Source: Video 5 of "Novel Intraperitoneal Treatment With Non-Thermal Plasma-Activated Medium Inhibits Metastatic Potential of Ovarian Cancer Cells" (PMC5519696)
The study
The authors expose serum-free RPMI-1640 culture medium to non-thermal atmospheric pressure plasma for 10 min, dilute this plasma-activated medium (PAM), and test what it does to the human ovarian cancer line ES2 in culture and in mice.

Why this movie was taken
It is one of six videos from a real-time cell-imaging system (IncuCyte) used to follow ES2 migration and invasion alongside endpoint assays. Videos 4 to 6 belong together as a set; from the order, this is probably the invasion set, but that is not certain. Which treatment this video shows (control or a PAM dilution) is not stated in the text available. Single panel, transmitted-light view in grey, no fluorescent marker described. The blue overlay is not explained; it probably marks the cell-free scratch area at the start. The printed clock runs from day 0, 0:00 to day 1, 12:00 (36 h), about one frame per hour. Field 1.18 x 1.18 mm; scale bar 200 µm.

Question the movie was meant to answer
Do ES2 cells move into the cell-free gap under this condition, and if so, how and how far over the recording?

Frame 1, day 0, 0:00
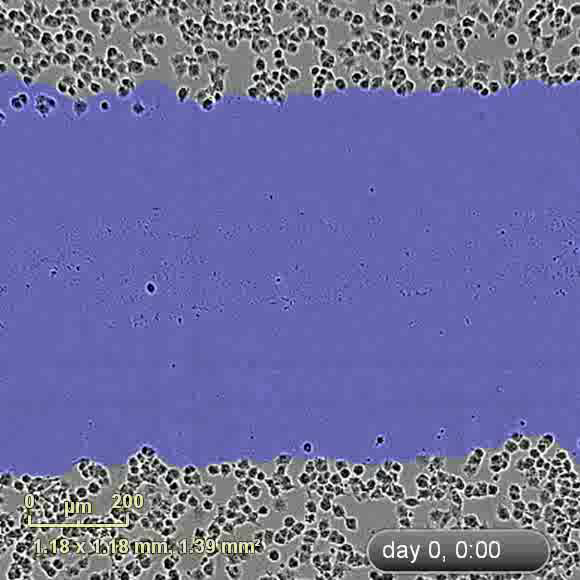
ES2 cells, a human ovarian cancer line, form two facing populations separated by a cleared strip about 0.75 mm wide. To cross it, a cell normally grips the substrate through integrins, pushes out an actin-driven lamellipodium toward the free space, and pulls its rear forward by myosin contraction. If this is the invasion set, the gap is probably filled with a matrix gel, so the cells would also have to squeeze through or digest it with proteases. Plasma-activated medium typically carries hydrogen peroxide and other reactive species, which could impair adhesion, motility or survival; whether these cells received it is unknown.

At time zero the cells are poorly spread: nearly all are compact and round with bright halos, a sign of thick, weakly flattened bodies, and they sit in clumps and short chains with bare substrate between them rather than in a closed sheet. No clear protrusions reach into the gap. The rounding could reflect recent wounding, medium change or gel overlay, or early treatment stress; one frame cannot separate these. A few stray cells and small remnants, probably left by the scratch, lie inside the strip, so later arrivals must be distinguished from them. Recovery would first show as flattening and elongation at the margins.

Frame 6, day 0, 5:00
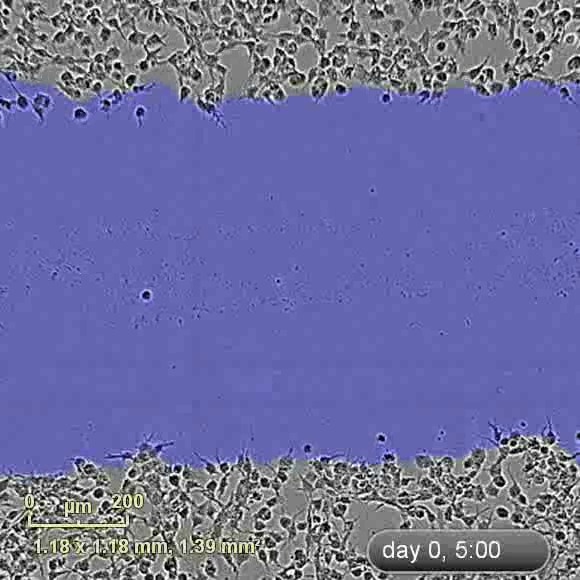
The ES2 cells are recovering from rounding and beginning to probe the gap, although neither front has moved forward as a whole. Cells inside both populations elongate first, losing their bright halos and linking into networks of spindle-shaped cells by about 2 to 3 h. Edge cells follow, and by 4 to 5 h several extend slender, often branched processes tens of micrometres into the strip. I expected recovery to show first at the margins, but it began in the interior.

Such spreading normally needs integrin attachment and actin assembly, so the initial rounding was largely reversible and most cells remain capable of moving. Mild or delayed PAM damage is still possible. Thin, forked processes rather than broad lamellipodia suggest cells feeling their way through a matrix, which favours the invasion set, but ES2 cells could also make them on bare plastic. The isolated cell in mid-gap stays round, so it is probably poorly attached or dying.

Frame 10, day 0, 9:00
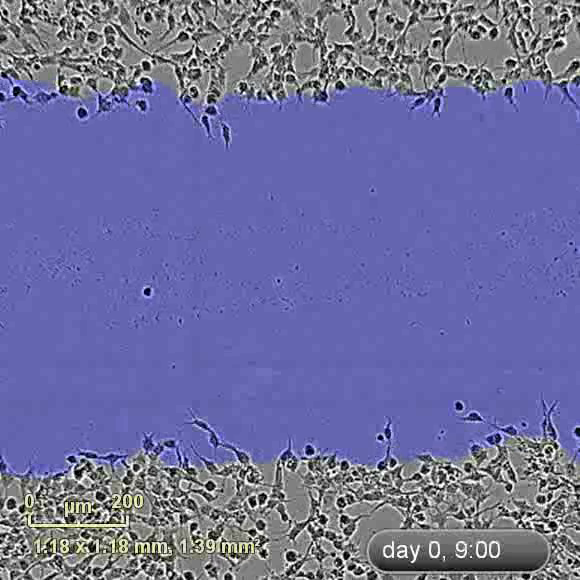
The ES2 cells are now moving from probing to entering the gap, as single spindle-shaped cells and short chains rather than as a sheet. Bodies follow the processes: one leader from the upper population advances roughly 50 µm in 4 h, and from the opposite edge cells line up end to end by 9:00, the foremost tip about 100 µm out. Most of both margins has barely advanced.

This is mesenchymal-type movement, probably driven by a polarised actin protrusion with integrin grip and myosin-driven retraction at the rear. Followers may be using a path opened by the leader, which would fit invasion through gel, but chains alone do not prove it.

Shape remains reversible. One escaped cell rounds at 7:00, and at 8:00 two elongated cells lie in line there, the foremost round again at 9:00. Division or a follower catching up could both explain this. Any PAM present has not abolished motility so far.

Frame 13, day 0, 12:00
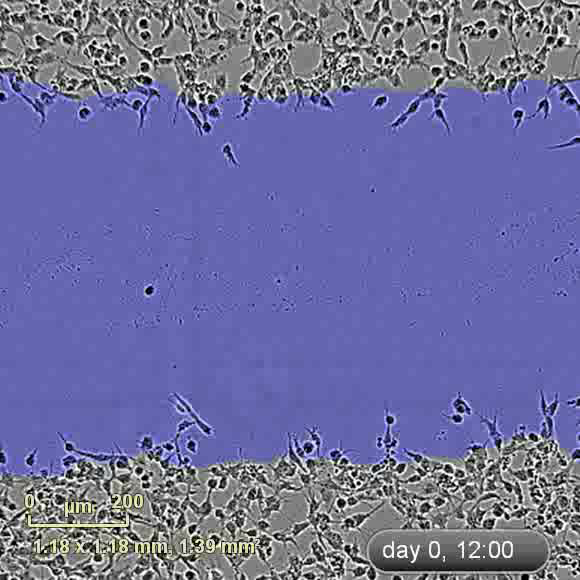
The ES2 invasion is continuing as a slow escape of individuals, and leaders can now leave their followers behind. The foremost cell from the upper population advances about 35 µm in 3 h, close to its earlier pace of roughly 12 µm/h, and now stands apart from the cells behind it. That weakens my suggestion of a shared path: contact with followers is evidently not required.

The opposite chain shows how such cells probably move. Its front extends about 40 µm by 11:00, then stalls, while by 12:00 the rear has let go of the margin. This fits actin-driven protrusion first, then myosin contraction and loss of rear adhesions.

Persistence varies: the pair that rounded and elongated earlier is rounded again, with little net progress, while new spindle cells and a short chain leave the upper margin. Both margins are otherwise nearly stationary, and the mid-gap cell stays compact. Slow travel fits passage through gel or mild PAM inhibition. In a companion recording of the same set (Video 4), ES2 cells already occupy over a third of their gap at 12:00, against about a tenth here. If that one is the untreated control, which its missing label cannot confirm, something beyond the gel is slowing these cells.

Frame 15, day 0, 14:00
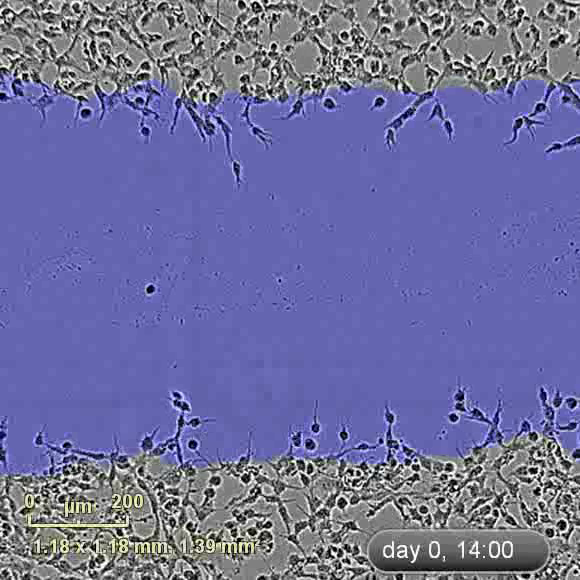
The ES2 invasion is becoming a relay, with more cells leaving both margins and some followers reconnecting with escaped cells. The upper leader moves about 35-40 µm in 2 h, somewhat faster than before, while a cell behind it stretches a long, thin process along almost the same line, nearly reaching its rear by 14:00. My 12:00 note discounted path sharing too strongly: leaders do not need followers, but followers may still use their track, through softened matrix, deposited adhesion proteins or chemical cues.

The opposite front group shows the contraction phase: its tip stays nearly fixed while its rear draws forward by 13:00, as expected from myosin pulling against front adhesions. The elongated cells there shorten into a cluster of compact bodies at the tip. A second cell already lay beside the leader's tip at 12:00, so this looks like neighbours contracting together rather than a division, although a division among them cannot be excluded. By 14:00 other cells bridge back toward the margin. The nearby rounded pair likewise joins a branched chain, its front gaining only about 20 µm.

Bulk margins and the mid-gap round cell barely change, so invasion still depends on a minority.

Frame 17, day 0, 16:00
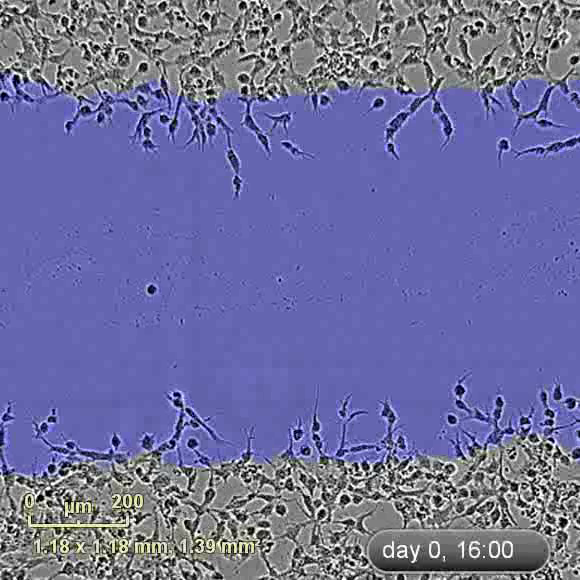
The ES2 relay in the upper population now closes up. The follower's body moves about 40-50 µm along its thin process in the first hour and meets the leader's rear by 15:00, while the leader advances only about 30 µm over the whole 2 h and becomes more compact. A follower outpacing its leader on the same line supports track use, probably through softened matrix or deposited adhesion proteins, though being pulled by cell-cell contact is also possible.

Elsewhere, escape is not strictly directed across the gap. One spindle cell breaks away from its neighbours and travels mostly along the margin, a nearby chain stretches roughly 60 µm the same way, and another freed cell rounds up with a thin process still out. On the opposite side the foremost cell stalls, while a cell behind it elongates back toward the margin. A round cell there becomes branched, then two slender arms, perhaps after division. This suggests local contact and adhesion steer individuals as much as free space does. The mid-gap cell remains round.

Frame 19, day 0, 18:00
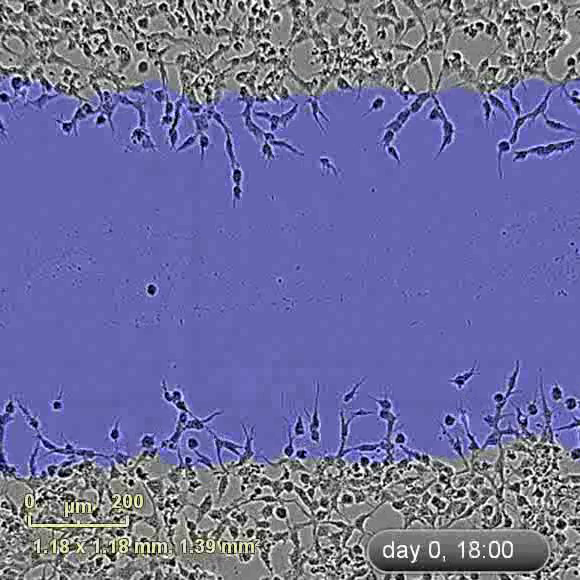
The ES2 invasion is now limited by how long each cell keeps moving, and near the upper margin also by survival. The freed spindle cell covers about 70 µm in 2 h, some 35 µm/h, and turns obliquely into the gap, while the foremost leader gains only about 15 µm with its follower now against its rear and another cell stretched along the same track. My earlier reading of uniformly slow travel was too simple: some cells move quickly here, and pauses slow the overall advance.

Not far away, a small group that had just left the upper margin rounds by 17:00, and by 18:00 at least one of its cells has become a granular cluster about 35-40 µm across. This fits apoptotic blebbing and break-up, though no death marker reports it. Similar granular clusters now lie inside the upper population. PAM damage, lost survival signals or chance could each contribute.

Opposite, two cells detach from their chains by 17:00 and are elongated by 18:00, consistent with loosening of cell-cell contacts followed by renewed polarity. Nearby, a long process appears beside a round cell by 17:00 and carries a spindle body by 18:00, as expected when actin protrusion precedes myosin-driven body transport. Another lone cell rounds again, so freedom from neighbours does not guarantee movement.

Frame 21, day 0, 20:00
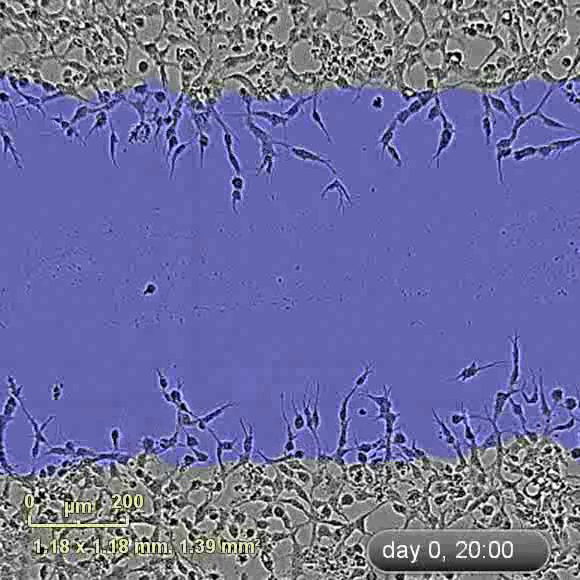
The ES2 relay now recurs at several sites: followers extend along a leader's line and close on its rear while the leader is still moving. The foremost cell of the lower population pushes its tip out about 55 µm in 2 h and its body about 40 µm; the round cell behind it spreads by 20:00 into an angular body joined to its rear. Near the upper margin, the freed cell advances about 50 µm and becomes thin and branched, while a spindle cell stretches almost to it. This strengthens the case for shared tracks or contact guidance, though both cells could simply follow the same cue.

The upper leader barely advances, supporting persistence as a limit. The granular cluster at the upper margin does not recover and takes in the place of a neighbouring cell, which supports death there. Between two lower chains a small, thin spindle shrinks into a ball only about 12 µm across, small enough to be a detached piece of a cell. Farther along the same margin, a round loner becomes small and lumpy, from either division or death. The mid-gap cell turns teardrop-shaped at 20:00; if this lasts, my "dying" reading weakens.

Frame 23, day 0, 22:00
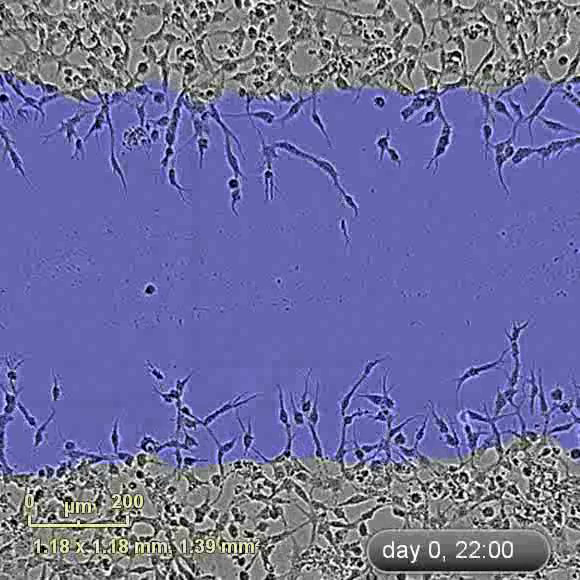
The ES2 chains now both lengthen and break, so the advance depends on contacts that form and dissolve within hours. Beneath the upper margin, a paired group separates by 21:00 as the cells behind it draw back, probably because tension overcame the cell-cell link. Two neighbouring invaders push their tips about 55 µm farther.

In the other relay, the follower stretches into a continuous strand ending at a compact body in the freed cell's place, with a long process reaching ahead at 21:00. By 22:00 that process has become a small separate spindle, under half the area of the compact body: either the leader pulling away or, at least as likely, a piece of its process pinching off.

Opposite, the foremost cell slows, gaining only about 20-25 µm as its tip forks, while the neighbouring loner elongates to meet its chain. The lumpy loner regains a spindle shape, which argues against my suggestion that it might be dying. The tiny ball between two lower chains instead breaks into a few beads by 21:00, and by 22:00 a process from one chain reaches past them, so cell pieces as well as whole cells may be lost here. The mid-gap cell rounds again, so its teardrop shape was only a transient polarisation.

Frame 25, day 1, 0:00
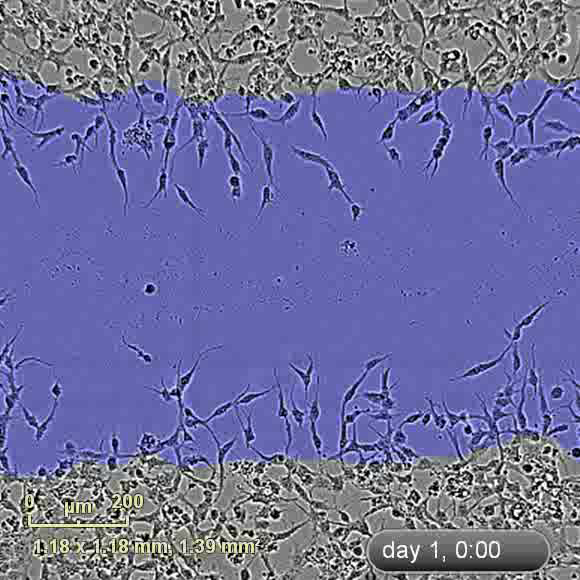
The upper ES2 relay now loses its foremost piece. The small spindle ahead thins and forks by 23:00, then becomes a granular cluster by 0:00, as expected when cytoplasm blebs and breaks up. Whether a whole cell died is uncertain. The compact body at the strand's tip, from beside which this piece emerged, survives intact, so the loss of a pinched-off process is at least as likely as the death of an escaped cell; cell fragments without a nucleus can bleb too, as cut amoeboid cells and leukocytes show (PMC4552846). The strand behind releases its rear by 23:00, but its front stalls.

The larger cluster beneath the upper margin is better evidence of death: it has stayed granular for about 6 h and now spans roughly 50 µm. PAM damage, lost survival contacts or chance could each explain it.

Elsewhere, motility persists. The foremost lower cell resolves its forked tip into one dominant process, which advances about 60 µm, mostly in the first hour; its body follows. Probably one actin protrusion gained stronger adhesion while the other retracted. A lower loner likewise compacts, then extends a long process toward the gap, and a chain tip beneath the upper margin breaks free as a spindle. The mid-gap cell remains round.

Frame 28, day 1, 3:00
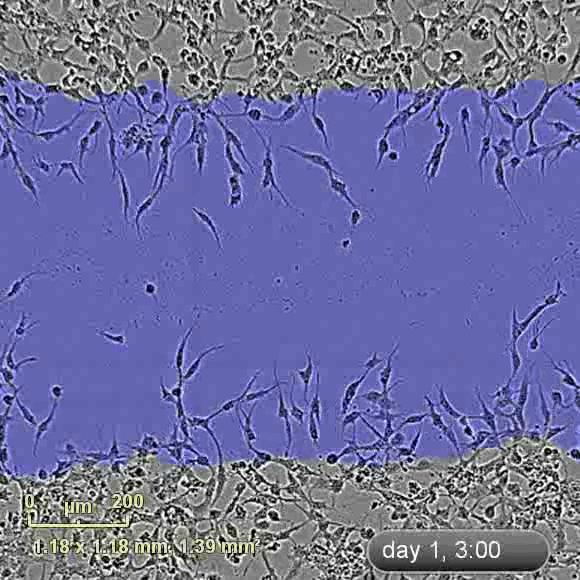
The ES2 cells keep invading, but leader and follower now look like temporary roles. In one lower chain, the front cell's tip stays put while a neighbour sends a new spindle about 80 µm forward and overtakes it. This suggests that whichever cell holds the stronger actin protrusion leads, rather than a specialised cell.

Contact also redirects cells. Beside the foremost lower cell, a spindle pointing away along the gap withdraws its tip and travels back roughly 100 µm into the chain, probably by myosin contraction along its attached rear process, which becomes a new front. The foremost cell gains only about 40 µm meanwhile, and a forked cell advances separately beside it.

The lower loner contracts by 2:00, then re-extends about 65 µm on, and the freed upper spindle covers a similar distance. A cell from outside the field reaches mid-gap. The granular remains ahead of the upper relay condense into a dark remnant only about 12 µm across, which suits a broken-up cell fragment or a dead cell better than a survivor. The compact body behind it stays whole and separates from the follower's tip. The round mid-gap cell is unchanged.

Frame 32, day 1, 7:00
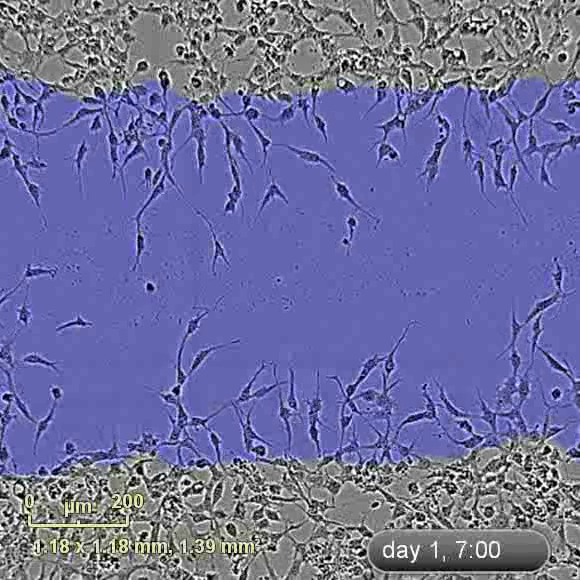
The ES2 invaders from opposite populations are now close to bridging the gap, though only as single pioneers. The lower cell opposite the freed upper spindle pushes its tip about 90 µm forward while its body follows by roughly 70 µm. The upper spindle gains about 55 µm and forks at the front, narrowing the space between their tips from about 160 to 60 µm. Mutual attraction is possible, but each could simply be persisting into open space.

The upper spindle also trails a long strand that meets the chain behind by 7:00, either its own stretched rear or a follower reaching along its track. Beside it, another chain's leader advances about 85 µm. Motility is therefore not fading at 31 h, so any PAM present is not causing progressive arrest in these cells.

Direction still varies: the lower loner travels about 75 µm, mostly along the gap, and an upper spindle withdraws its long front process into a short fork. The dark remnant stays fixed as a compact neighbour reaches it; the mid-gap cell remains round.

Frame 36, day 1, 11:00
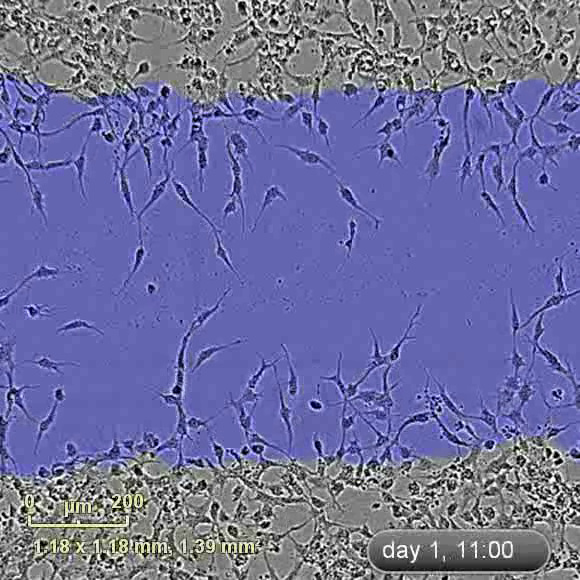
The ES2 pioneers consolidate their tracks rather than closing the gap. The freed upper spindle replaces its front fork with one process, and its tip comes within about 30 µm of the opposing cell, which gains only about 15-20 µm; they do not visibly touch. The strand behind it proves to be mainly a follower's process: a cell body moves into it by 9:00-10:00, and its rear separates from the chain by 11:00. The neighbouring leader pushes its tip about 60 µm forward while a second follower converges on its track, strengthening contact or path guidance. Near the upper margin, a sideways link between two invaders thickens into a cell body.

Survival looks insecure at more sites. Granular clusters spread among cells near both margins: one lower invader's front breaks into granules from about 8:00, and a round lower cell turns lumpy, probably apoptotic fragmentation. A lower spindle rounds by 10:00, either before division or while losing adhesion. PAM or serum deprivation could contribute. Crowding is a weaker explanation, because the denser ES2 populations of companion Video 4 keep a nearly unbroken layer, although the treatments are unlabelled. The mid-gap cell stays compact.

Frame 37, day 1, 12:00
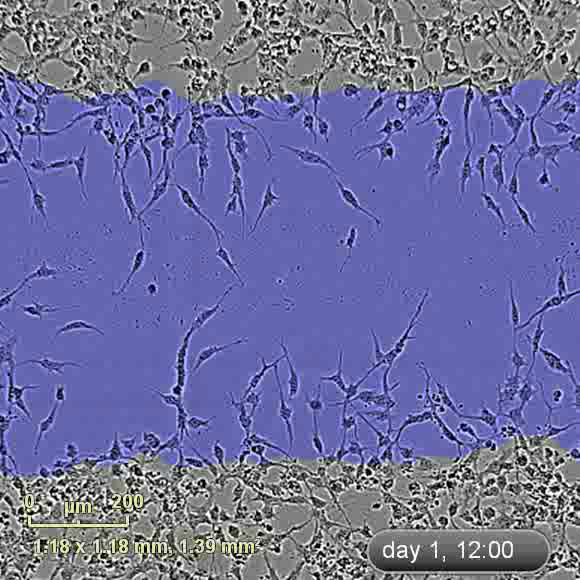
The ES2 pioneers end the recording close to bridging the gap, but without resolved contact. The opposing tips stay about 20-25 µm apart, barely closer than an hour ago, while the leader of another lower chain extends its tip another 35 µm or so. Actin protrusion therefore persists at 36 h, even as particular leaders pause.

Shape recovery continues too: a forked upper invader becomes a spindle, and a compact cell in the lower half elongates again. The rounded lower cell turns angular and joins a strand to the cell behind it, with no sign of two daughters, so renewed adhesion now fits better than division. The lumpy round cell looks more compact, weakening my reading of fragmentation there.

Overall, ES2 cells do enter the space as individuals and loose chains from both sides, but cells occupy only about a third of the strip. Intermittent persistence, and probably some death, limit the advance. The companion recordings place this condition between two others: cells occupy about three quarters of the gap in Video 4 and a quarter in Video 6. Graded inhibition by PAM would explain that order, but the labels that would prove it are missing.

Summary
ES2 cells invade as intermittently moving, mesenchymal-type individuals and loose chains. Thin processes, presumably actin-driven, reach forward; bodies follow, probably through integrin grip and myosin contraction. At 0:00 the cells are rounded and poorly spread. They elongate by 2-3 h inside both populations, and by 4-5 h edge cells probe the strip. Bodies enter by 9 h, and the furthest tips stand about 150 µm out at 12 h. From 14 h followers extend along leaders' lines, sometimes closing on their rears. Chains also break, cells re-round, and a lower-chain follower overtakes its leader by 27 h. Speed varies from near zero to about 35 µm/h, so persistence limits the advance. Survival probably does too: a group near the upper margin becomes a lasting granular cluster at 17-18 h. The small piece that breaks up ahead of the upper relay around 24 h may be only a pinched-off process. The furthest tips reach about 250 µm at 20 h and 350-390 µm at 36 h, when two opposing pioneers nearly meet 20-25 µm apart. Followers occupy much of the zone behind, but the middle stays sparsely populated.

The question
Yes, ES2 cells enter the gap from both sides under this condition, as single spindles and branching chains rather than as a sheet. Comparing 0:00, 12:00, 20:00, 27:00 and 36:00 shows this clearly: the furthest pioneers cross roughly half the 0.75 mm strip, but cells occupy only about a third of it at 36 h.

The companion recordings give this a scale. In Video 4 cells occupy about three quarters of the gap at 36 h and in Video 6 about a quarter; in the middle half of the gap the shares are roughly 60%, 20% here and 2%. This graded order would fit control, weaker and stronger PAM, so this movie probably shows partial inhibition. The labels are missing, each condition is one field, and Video 4 starts with denser cells, so this remains an inference. Thin chains also appear in Video 4, whereas in Video 1, probably a migration control, flatter ES2 cells nearly close the gap within 12 h. Chain-like travel therefore belongs to this assay, probably a gel, more than to the treatment. Division was never clearly resolved, so proliferation may contribute to cell numbers.

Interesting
Followers reuse leaders' lines, yet leader and follower can swap (14-20 h, 27 h, 34-35 h). This suggests conditioned tracks, through matrix remodelling or deposited adhesion proteins, without a fixed leader type. I am fairly confident of the pattern, less of the cause. Matrix imaging, protease inhibitors and ablation of leaders could test it.

Inside both populations, granular clusters appear by 12-18 h and grow beside bare patches while edge cells invade. The layers of Video 4 stay nearly unbroken although they are denser, and Video 6 shows granular clusters too. Death linked to treatment is therefore more likely than death from crowding alone, but living cells could also be aggregating. I am moderately sure of the clustering and less sure about death. Caspase-3/7 and membrane-integrity dyes, at several densities and with or without PAM, would separate these.

Several cells near mid-gap at one side lie along the strip at 36 h, whereas most chains point across it. Scratch grooves or aligned matrix may guide them, or entry from outside the field may set their direction. Confidence is low, as few cells are involved. Matrix fibre imaging and a scratch-free, removable-barrier gap would test this.

